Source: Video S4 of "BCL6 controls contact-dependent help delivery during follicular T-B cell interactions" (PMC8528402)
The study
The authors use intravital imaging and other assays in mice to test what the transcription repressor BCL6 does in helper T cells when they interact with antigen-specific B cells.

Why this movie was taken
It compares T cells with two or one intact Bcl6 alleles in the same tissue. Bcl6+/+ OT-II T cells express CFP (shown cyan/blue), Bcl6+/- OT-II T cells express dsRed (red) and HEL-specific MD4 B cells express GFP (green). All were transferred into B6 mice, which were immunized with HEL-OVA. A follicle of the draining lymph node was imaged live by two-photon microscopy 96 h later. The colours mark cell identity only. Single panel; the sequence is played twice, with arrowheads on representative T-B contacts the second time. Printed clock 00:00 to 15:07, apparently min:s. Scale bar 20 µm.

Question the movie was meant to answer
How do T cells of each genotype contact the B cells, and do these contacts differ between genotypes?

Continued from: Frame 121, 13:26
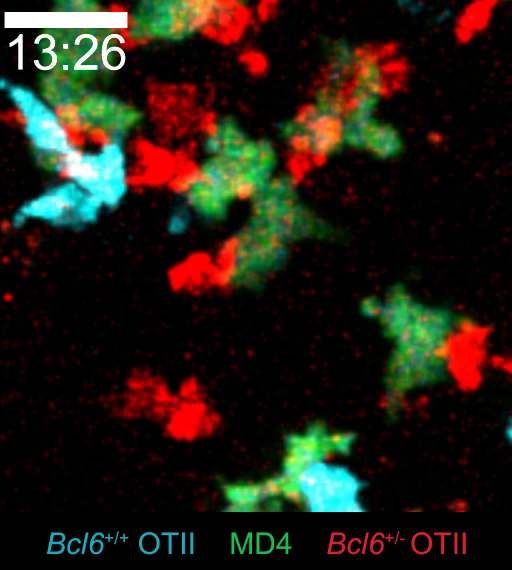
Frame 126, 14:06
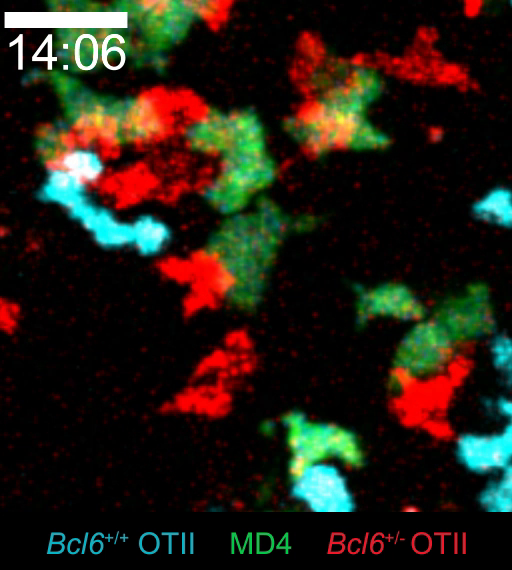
Bcl6+/- T cells are taking over the left-hand B cell as Bcl6+/+ T cells give it up. From 13:36 to 14:06 the Bcl6+/+ signal along this MD4 cell shortens to a small bright end, while a lower Bcl6+/+ lobe advances its tip about 11 µm and becomes a long, curved body. Separate Bcl6+/+ T cells lay around this B cell until 13:16, when their signals merged, so the bright end and the crawling body probably belong to different cells rather than to one cell held by its rear. Bcl6+/- signal broadens across the B cell from 13:46, and another Bcl6+/- cell docks at its far end by 13:56.

Retention still varies. The narrow Bcl6+/- end on the freed B cell lets go by about 13:36, but on the dimmer MD4 cell a Bcl6+/- T cell widens its foothold, now nearly two minutes old. On the forked B cell, Bcl6+/- signal slides from flank to underside as the fork resolves into what are probably several B cells.

The lower Bcl6+/+ pair reaches about 3 min 40 s. Longer Bcl6+/- contacts keep weakening an all-or-none retention defect; a modest difference needs many more pairs.

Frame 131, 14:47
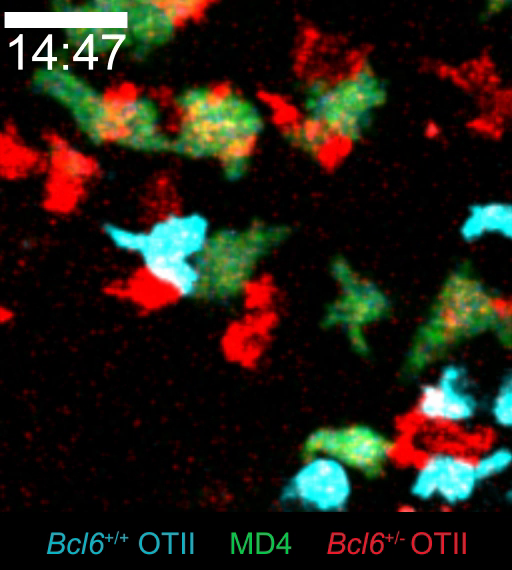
A Bcl6+/+ T cell has just replaced a Bcl6+/- T cell on the dimmer MD4 cell, the clearest face-to-face exchange so far. The crawling Bcl6+/+ body is clear of the left-hand B cell by 14:16, while the small Bcl6+/+ remnant there fades under Bcl6+/- signal by 14:27, perhaps a second T cell leaving the imaged depth or a rear being drawn in. The body reaches the dimmer B cell by about 14:37 and spreads along it, trailing a thin uropod. The Bcl6+/- occupant keeps its overlap until 14:27, holds only a tip at 14:37 and lies behind the newcomer by 14:47, after about two and a half minutes. Stronger adhesion could displace it, but so could coincident departure. Another Bcl6+/- cell reaches the same B cell's lower edge.

On the forked B cell's remnant, the Bcl6+/- contact ends by 14:47. That T cell moves among Bcl6+/+ cells and touches the MD4 cell of the lower Bcl6+/+ pair, which still holds at about 4 min 20 s, now along a narrower interface. Bcl6+/- cells nevertheless remain on the two upper B cells, so retention is not all-or-none.

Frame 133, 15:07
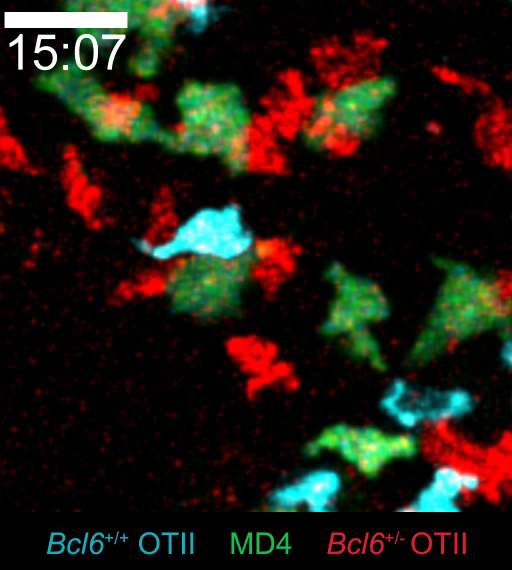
The Bcl6+/+ newcomer is sharing the dimmer MD4 cell rather than evicting its neighbour. It swings its front over the top of this B cell by 14:57, while a foot still separates the Bcl6+/- occupant from it. By 15:07 the foot is withdrawn, the T cell lies broadly along the B cell with its uropod trailing, and the Bcl6+/- cell touches the exposed flank again. The exchange at 14:47 was therefore temporary, probably crawling geometry rather than stronger adhesion. Another Bcl6+/- cell climbs the opposite flank as the B cell rounds up.

The lower Bcl6+/+ pair comes apart by about 14:57, after roughly four and a half minutes. Higher up, Bcl6+/- signal fills the space between two MD4 cells, abutting both. The curved MD4 cell has carried Bcl6+/- signal since 09:54, probably from several T cells in turn.

Over fifteen minutes, both genotypes engage readily and both let go. The longest contact is Bcl6+/+, but depth losses and few pairs make any Bcl6-dose effect a question for measured contact area and duration in many pairs.

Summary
MD4 B cells present antigen to OT-II helper T cells, which crawl, touch B-cell membrane, then hold on, switch partner or leave. Known T-B biology suggests these contacts exchange help for signals that maintain the follicular helper programme; ICOS is reported to promote broad, entangled contacts (PMC6104813). The markers here report only cell identity.

At 00:00, T cells of both genotypes were already beside B cells. By 02:31, a Bcl6+/+ T cell and its B cell stayed joined by a lengthening B-cell process, which failed by 02:41. A Bcl6+/- contact made by 03:52 lasted about two and a half minutes, and another at the field's edge nearly three (05:22 to about 08:14). One Bcl6+/+ T cell arrived by 00:20 and kept B-cell contact for about ten and a half minutes, until its signal faded at 10:45-10:55, although early crowding makes its partner's identity uncertain. That B cell was then engaged by Bcl6+/+ and, by 11:45, Bcl6+/- cells. Another Bcl6+/+ pair held for about four and a half minutes. At 15:07, T cells of both genotypes touched the same B cell.

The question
The movie answers this partly. Both genotypes reach, spread along and leave B cells. The authors' own title card says reduced "SEI" in Bcl6+/- T cells, probably surface engagement, that is contact area rather than duration. In two dimensions, touching Bcl6+/+ profiles had a median of about 35% of their outline facing B-cell signal, against 28% for Bcl6+/-. That direction fits the card, but without the long-lived resident's site the Bcl6+/+ value falls to about 24%, so one pair drives it. At 04:12 the resident had about two-thirds of its outline engaged and the newly docked Bcl6+/- cell about a quarter, yet that cell reached about three-quarters by 05:33. The two longest contacts were Bcl6+/+, but other Bcl6+/+ contacts were brief, and Bcl6+/- signal stayed on one curved B cell from 09:54 to the end, probably from several T cells. Overlap in depth shows over B cells for dsRed but is hidden by CFP, which limits the area comparison. A companion movie of CFP and dsRed cells that are both Bcl6+/+ gave similar values (about 22% and 24%), so the labels alone do not explain the difference. Three-dimensional contact area and duration from many cells and mice are needed.

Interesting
1. B cells served several T cells at once, and T cells of both genotypes alternated on them (11:55, 14:37-15:07). This could mean competition for peptide-MHC or simply shared scanning. I am confident of the sharing, not of competition. Varying T-cell ratio or B-cell antigen load while imaging in 3D would test it.

2. Single T cells appeared to span two B cells, as the Bcl6+/+ resident did from 08:44 to 09:54. Helper cells might feed two partners or compare them before switching. Confidence is moderate, since depth or a second T cell can mimic bridging. Calcium reporters and labelled LFA-1 or synapse proteins could show whether both interfaces signal.

3. B cells changed shape around contacts: one process lengthened under apparent tension (02:11-02:31), and another reached toward a Bcl6+/- T cell, then shortened after it withdrew (05:43-06:13). B cells may actively search for help or be passively pulled. The shape changes are clear, the cause is not. Membrane-tension reporters and B-cell-specific actomyosin or ICAM-1 disruption could separate these possibilities.

